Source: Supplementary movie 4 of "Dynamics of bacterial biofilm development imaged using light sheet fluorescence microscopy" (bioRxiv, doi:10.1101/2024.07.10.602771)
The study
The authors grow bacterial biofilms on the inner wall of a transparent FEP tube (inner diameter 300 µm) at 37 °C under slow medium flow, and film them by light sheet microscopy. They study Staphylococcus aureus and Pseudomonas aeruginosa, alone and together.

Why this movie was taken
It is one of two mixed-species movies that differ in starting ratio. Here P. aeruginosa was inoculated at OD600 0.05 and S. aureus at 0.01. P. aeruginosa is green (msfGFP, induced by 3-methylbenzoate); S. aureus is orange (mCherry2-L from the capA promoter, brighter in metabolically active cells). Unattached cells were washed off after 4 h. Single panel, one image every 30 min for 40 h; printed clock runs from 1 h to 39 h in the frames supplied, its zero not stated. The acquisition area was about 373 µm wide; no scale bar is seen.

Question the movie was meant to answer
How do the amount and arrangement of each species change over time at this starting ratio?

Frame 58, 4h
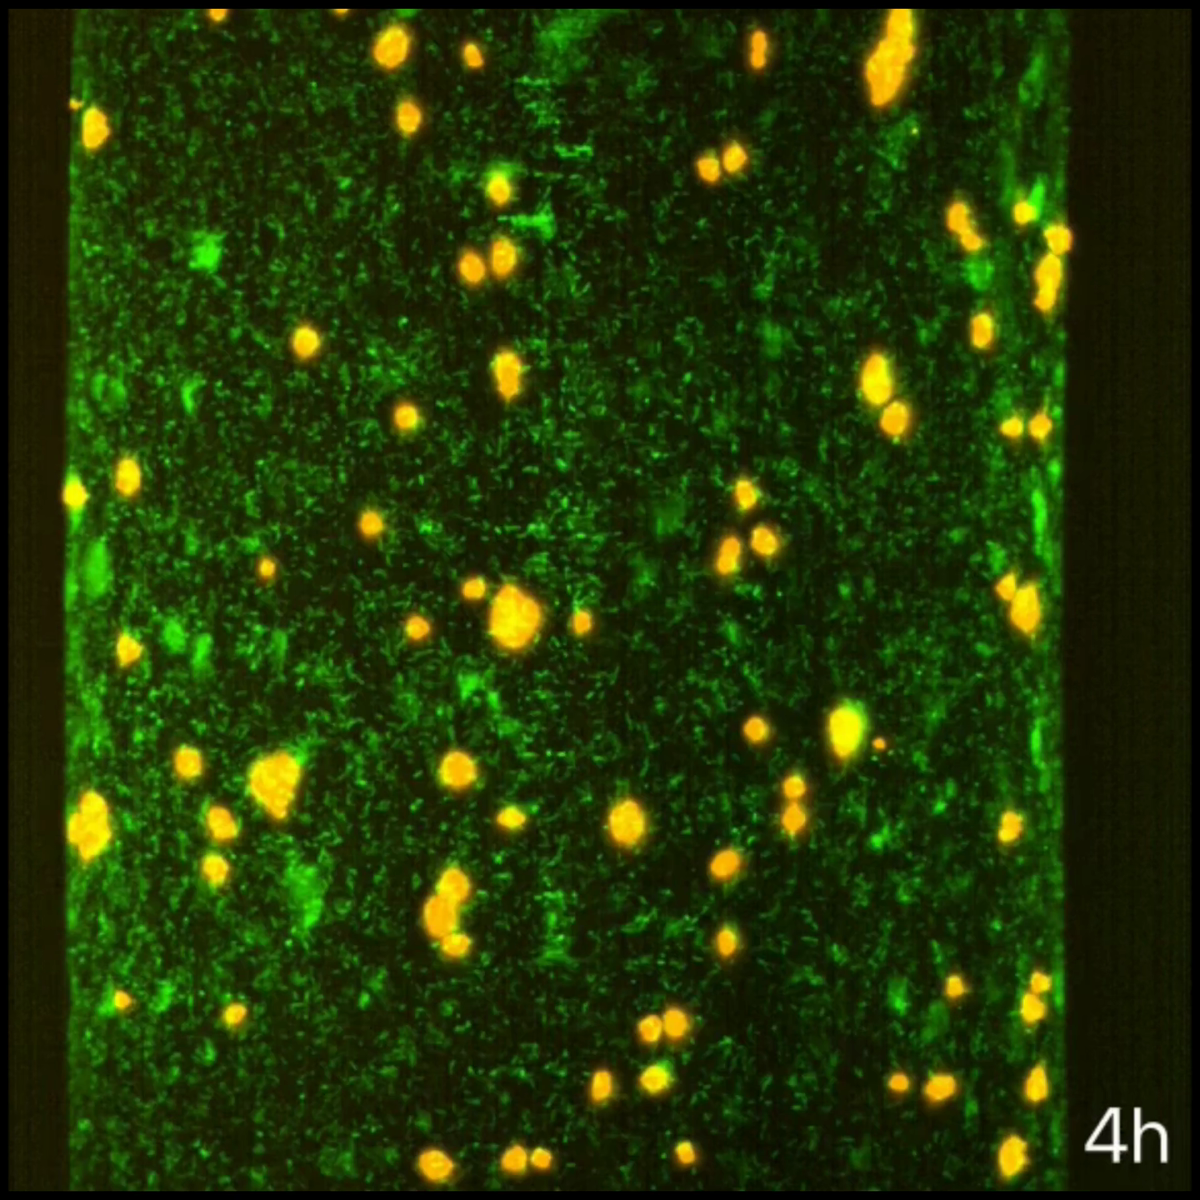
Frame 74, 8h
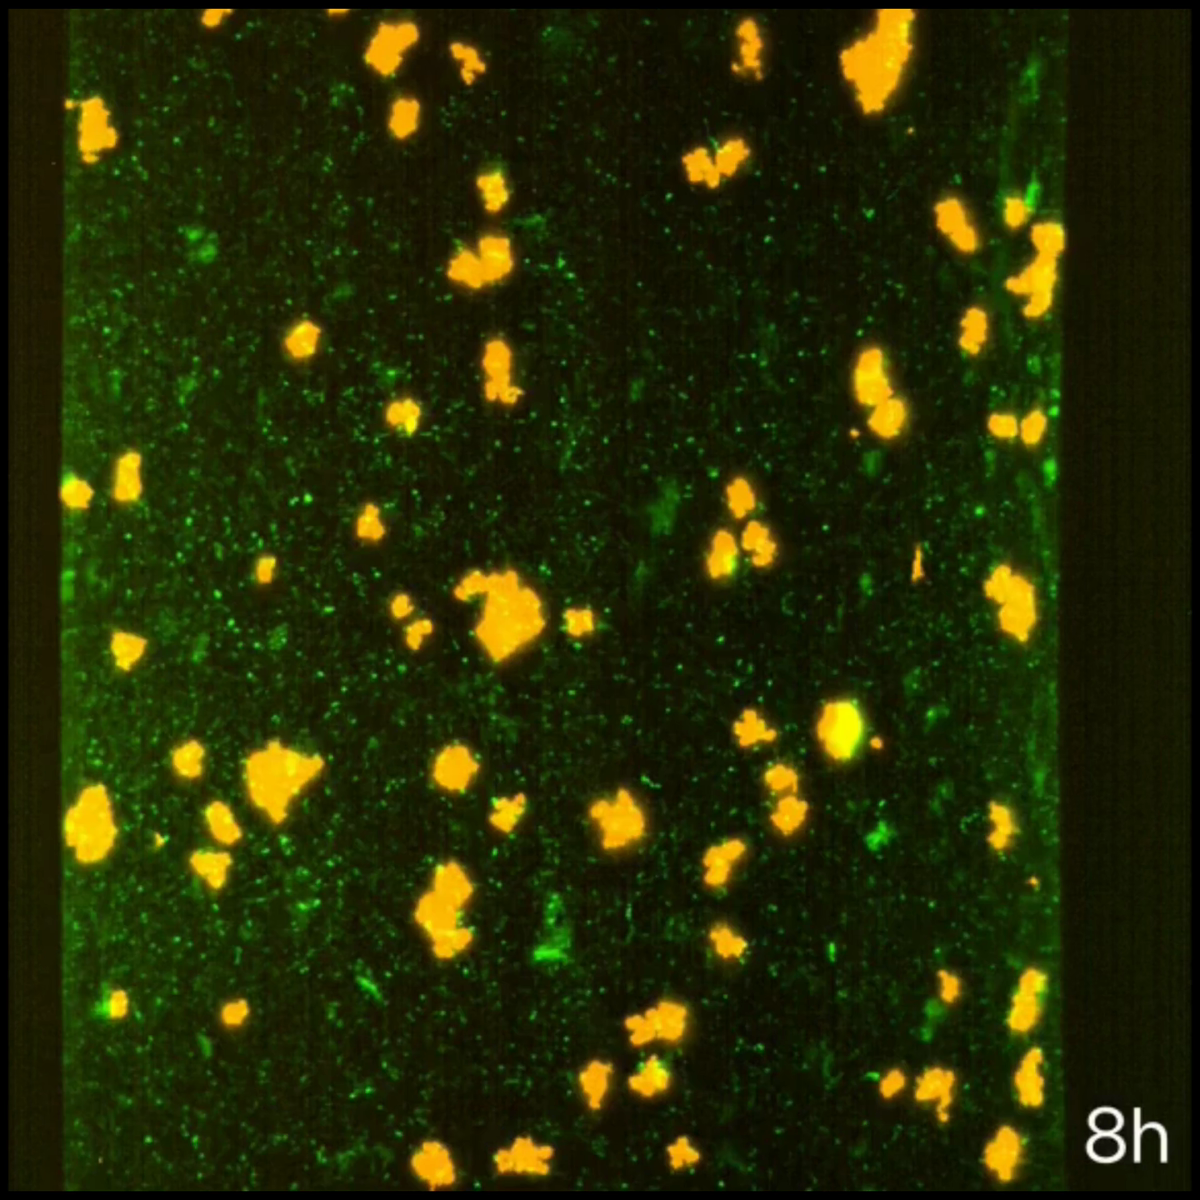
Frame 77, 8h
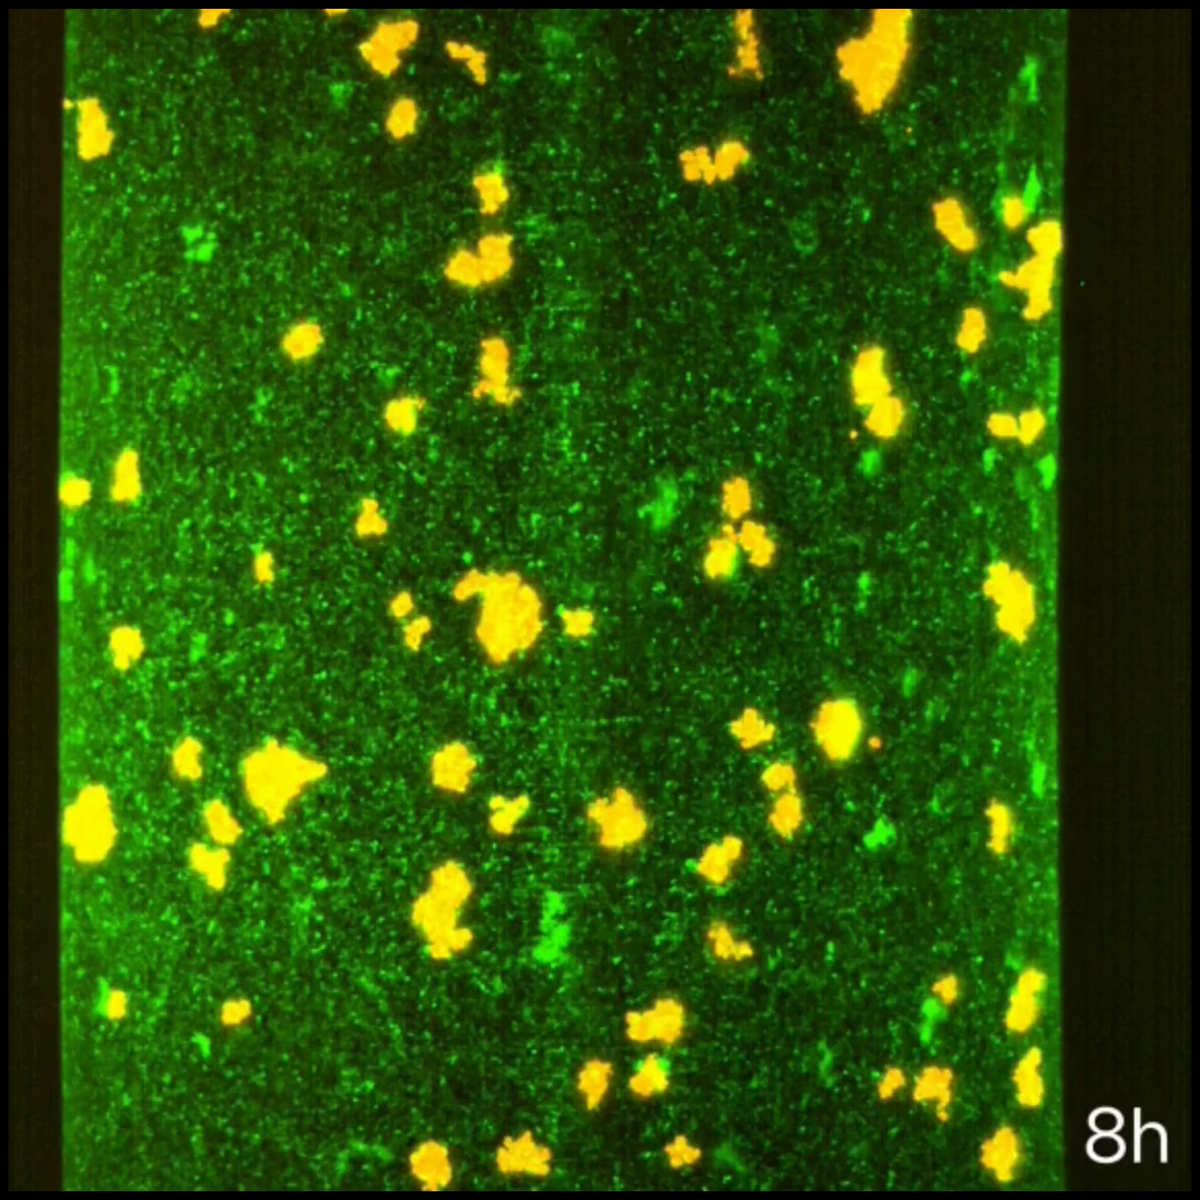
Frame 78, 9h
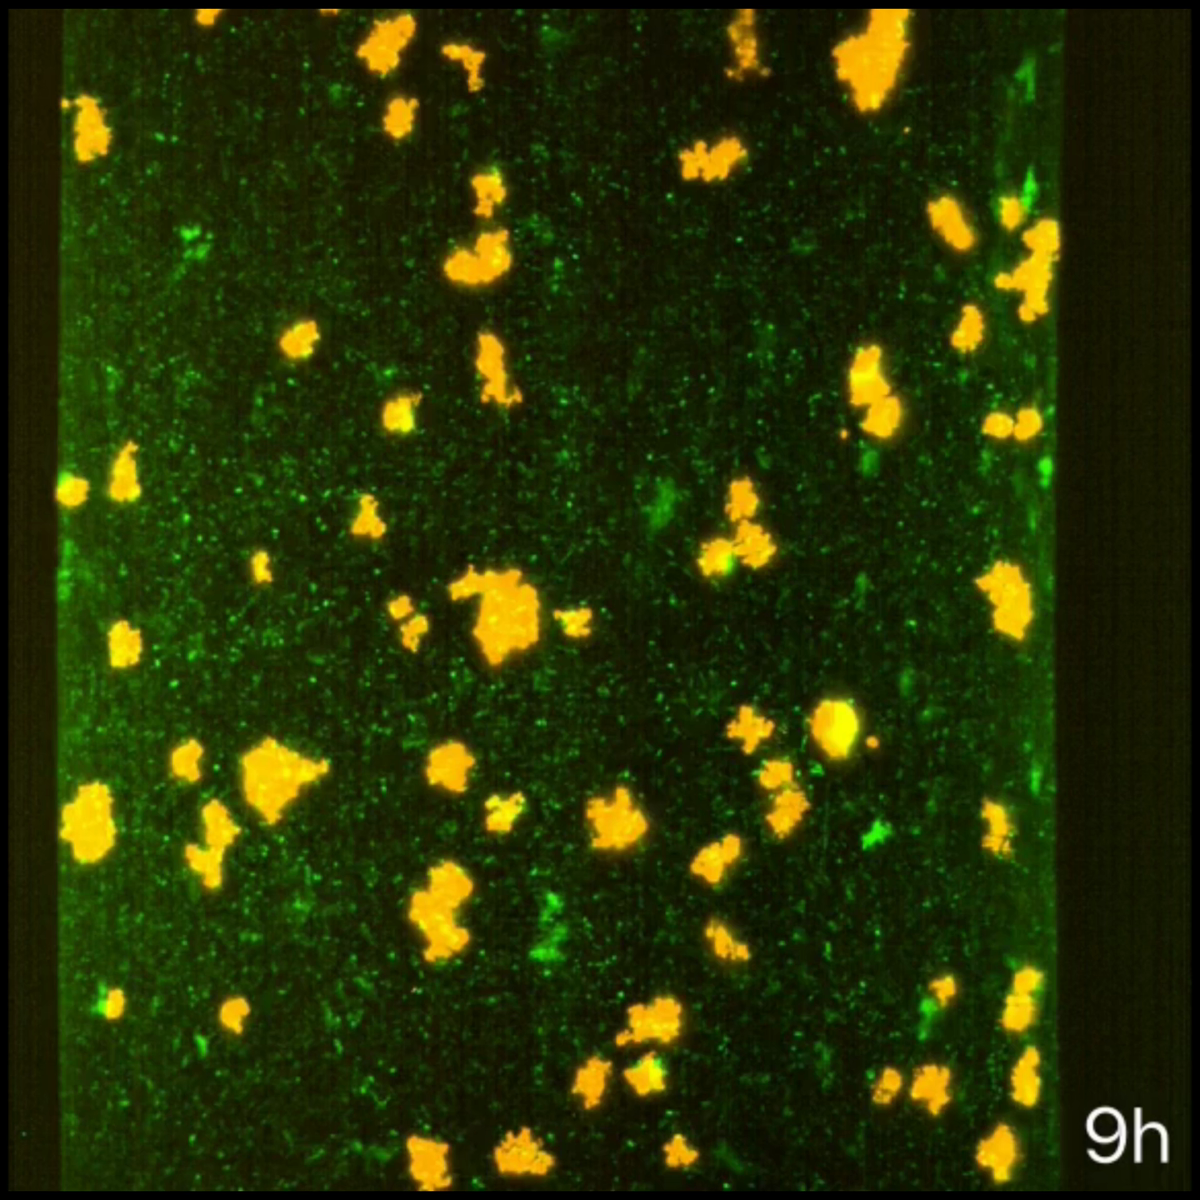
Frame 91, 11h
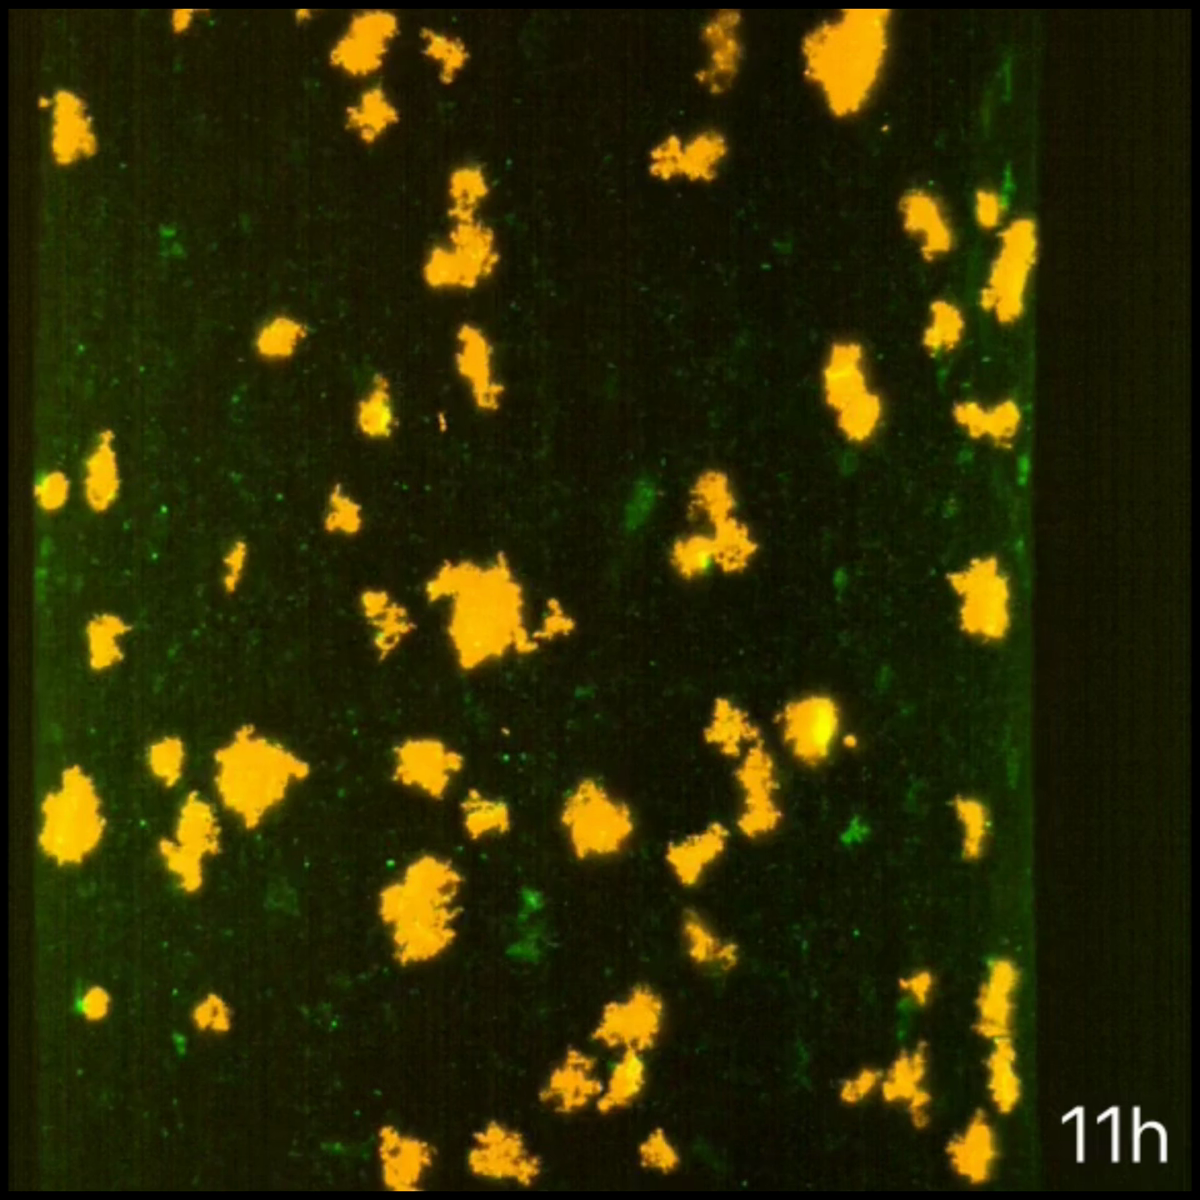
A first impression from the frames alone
S. aureus spreading nearly pauses while the P. aeruginosa carpet is at its peak, then resumes as the carpet collapses. Seen: cluster footprints grow strongly from 1 to 4 h, look almost unchanged in the 4, 5 and 6 h views when P. aeruginosa signal is highest, and are visibly larger by 7-8 h when the carpet has thinned. The areas in the earlier notes agree in outline: about fourfold in the first 3 h, only about 40% from 4 to 8 h, then about a quarter in 2 h once the carpet is gone. Inference: a short-lived carpet may compete for oxygen or nutrients, or secrete something that slows S. aureus reversibly, which would be a natural on-off test within one movie. Alternatives are that early area is inflated as reporter brightness rises, or that growth turned into the lumen between 4 and 6 h.

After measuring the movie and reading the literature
Staph clusters slow early without clear recovery
In one movie of one tube, all 44 measured Staphylococcus clusters slowed their spreading before and during the peak of a Pseudomonas layer on the same wall, and as a group they did not clearly speed up when that layer faded, so a reversible on-off effect is not supported.

The decisive tests are missing: this is one tube, seen as saturated projections, with no replicate, z-stack or toxin mutant. Cause is therefore untested.

The first reader saw S. aureus clusters nearly stop spreading under a P. aeruginosa carpet and start again as it vanished. The slowing is real: 44 of 44 clusters grew more slowly at 4-6 h than at 2-4 h, the summed rate falling from 0.60/h at 1-3 h to 0.147/h. It is not a pause, since 44 of 44 still gained area. It also starts at 2.5-3 h, when carpet green is 19-24 against a 5.5 h peak of 81.

The resumption does not hold up. Green falls from 81 to 33 by 7.5 h while the summed rate stays at 0.10-0.11/h, then drops to 0.057/h at 9-11 h. Individual clusters are split: comparing 5-6.5 h with the hours after, 21 to 25 of 44 sped up, depending on the window. Absolute area gain did rise 16%, in 26 of 44 clusters, so a small recovery is not excluded, particularly as shrinking bloom understates later growth. One 30-min step at 8.5-9 h added 12% to the total (43 of 44 clusters up), with brighter red just after a one-image green flash. Stills either side of it look like resumed growth; its cause is unknown.

Carpet density does not matter locally: 0.142/h under dense and 0.140/h under sparse carpet (rho -0.13, p=0.41, n=44), although the test does find a cluster-size effect. A well-mixed substance would escape it.

The other movies disagree. With equal inocula and no early carpet, S. aureus also slows by 6 h, then its red footprint shrinks and recovers. Alone, S. aureus kept expanding at about 0.44/h at 3.5-5.5 h, 33 of 33 clusters above this movie's median; but at a higher mCherry threshold the rate is 0.29/h and 26 of 33. Clocks, stains and displays are not matched.

The modest account is lasting restraint in coculture, perhaps from P. aeruginosa, mixed with self-limitation and reporter bloom. The authors already say colonies were limited to 20-25 um, probably by abundant P. aeruginosa, and Fig. 8a shows inhibition outlasting conditioned medium. Fig. 6c skips 1-9 h and its 10 h panel still shows a populated wall; Fig. 7 shows only 64 h. Smaller colonies beside P. aeruginosa are known from PMC11389416. What remains new is a single-tube time course, not a reversible switch.

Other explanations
1) Reversible inhibition by the short-lived carpet, ~8%. Against: rate 0.10-0.11/h while carpet fell 81 to 33; rate vs carpet Spearman +0.31, p=0.24 (n about 16 intervals, weak); local carpet vs cluster rate rho -0.13, p=0.41, n=44, though the same test finds size (rho -0.56, p<0.001); dense half 0.142, sparse half 0.140/h. For: absolute gain +16% after the peak, 26/44 clusters; detrended r is -0.39 at zero lag. A well-mixed toxin would escape the local test. 2) Lasting inhibition by P. aeruginosa products: compatible; Fig. 8a shows S. aureus not growing 20 h after conditioned medium is replaced. Untested here. 3) Self-limitation, oxygen/nutrients, growth into the lumen: larger clusters grow relatively slower; movie 3 also slows to about 0.13/h by 5.5-6 h with background green 16-17, though at greater coverage. 4) Reporter bloom/saturation: the T100-T200 contour gap rises 3.5 to 4.8 px by 4.5 h and falls to 3.8 by 8.5 h, so early growth is inflated and later growth understated; this could hide a modest recovery. In movie 3 dimming alone could give a dip and recovery of footprint. 5) The 8.5-9 h step: acquisition irregularity, disturbance, focus or brightening; not resolved.

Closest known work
Nearest: PMC11389416 (passages opened), live confocal coculture in which S. aureus colonies have smaller base area with P. aeruginosa; area rises only when HQNO, siderophores and LasA are all removed; invasion roughens edges. Same: smaller clusters beside P. aeruginosa. Differs: ~24 h endpoint, no flow, no rise and fall of a carpet. Left as new: only the time course in one tube (slowing from about 3 h without clear recovery). PMC8426923 (opened): 6 h agarose time-lapse; P. aeruginosa hastens onset of S. aureus growth, total growth unaffected or reduced by strain. PMC8092195 (opened): HQNO loss alters spacing, not fitness. Search abstracts only: PMC2824698, PMC6841682, PMC6333908. No pause lifted by a fading carpet was found in these searches.

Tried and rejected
Encoder-dropped image as cause of the 8.5-9 h step: image positions fit about 2.4 frames per image, so none evident; an irregular acquisition interval remains possible. Green bleed into red: red background rises only 20 to 27, far below threshold 150, though it inflates a threshold of 60. Lagged detrended correlations, -1 to +2 h: r -0.46 to +0.07, too few points to decide. Smooth decay to a floor fits (residual SD 0.015/h) but only after leaving out the 7.5-8 h (+0.08) and 8.5-9 h (+0.16) intervals. One-image return of green at 8 h: growth rose (0.15/h) rather than fell, but this may be a passing cloud. Outline lobing (solidity 0.96 to 0.84) is confounded by shrinking bloom. Movie 1 changes field at frame 62; no rate taken across it.

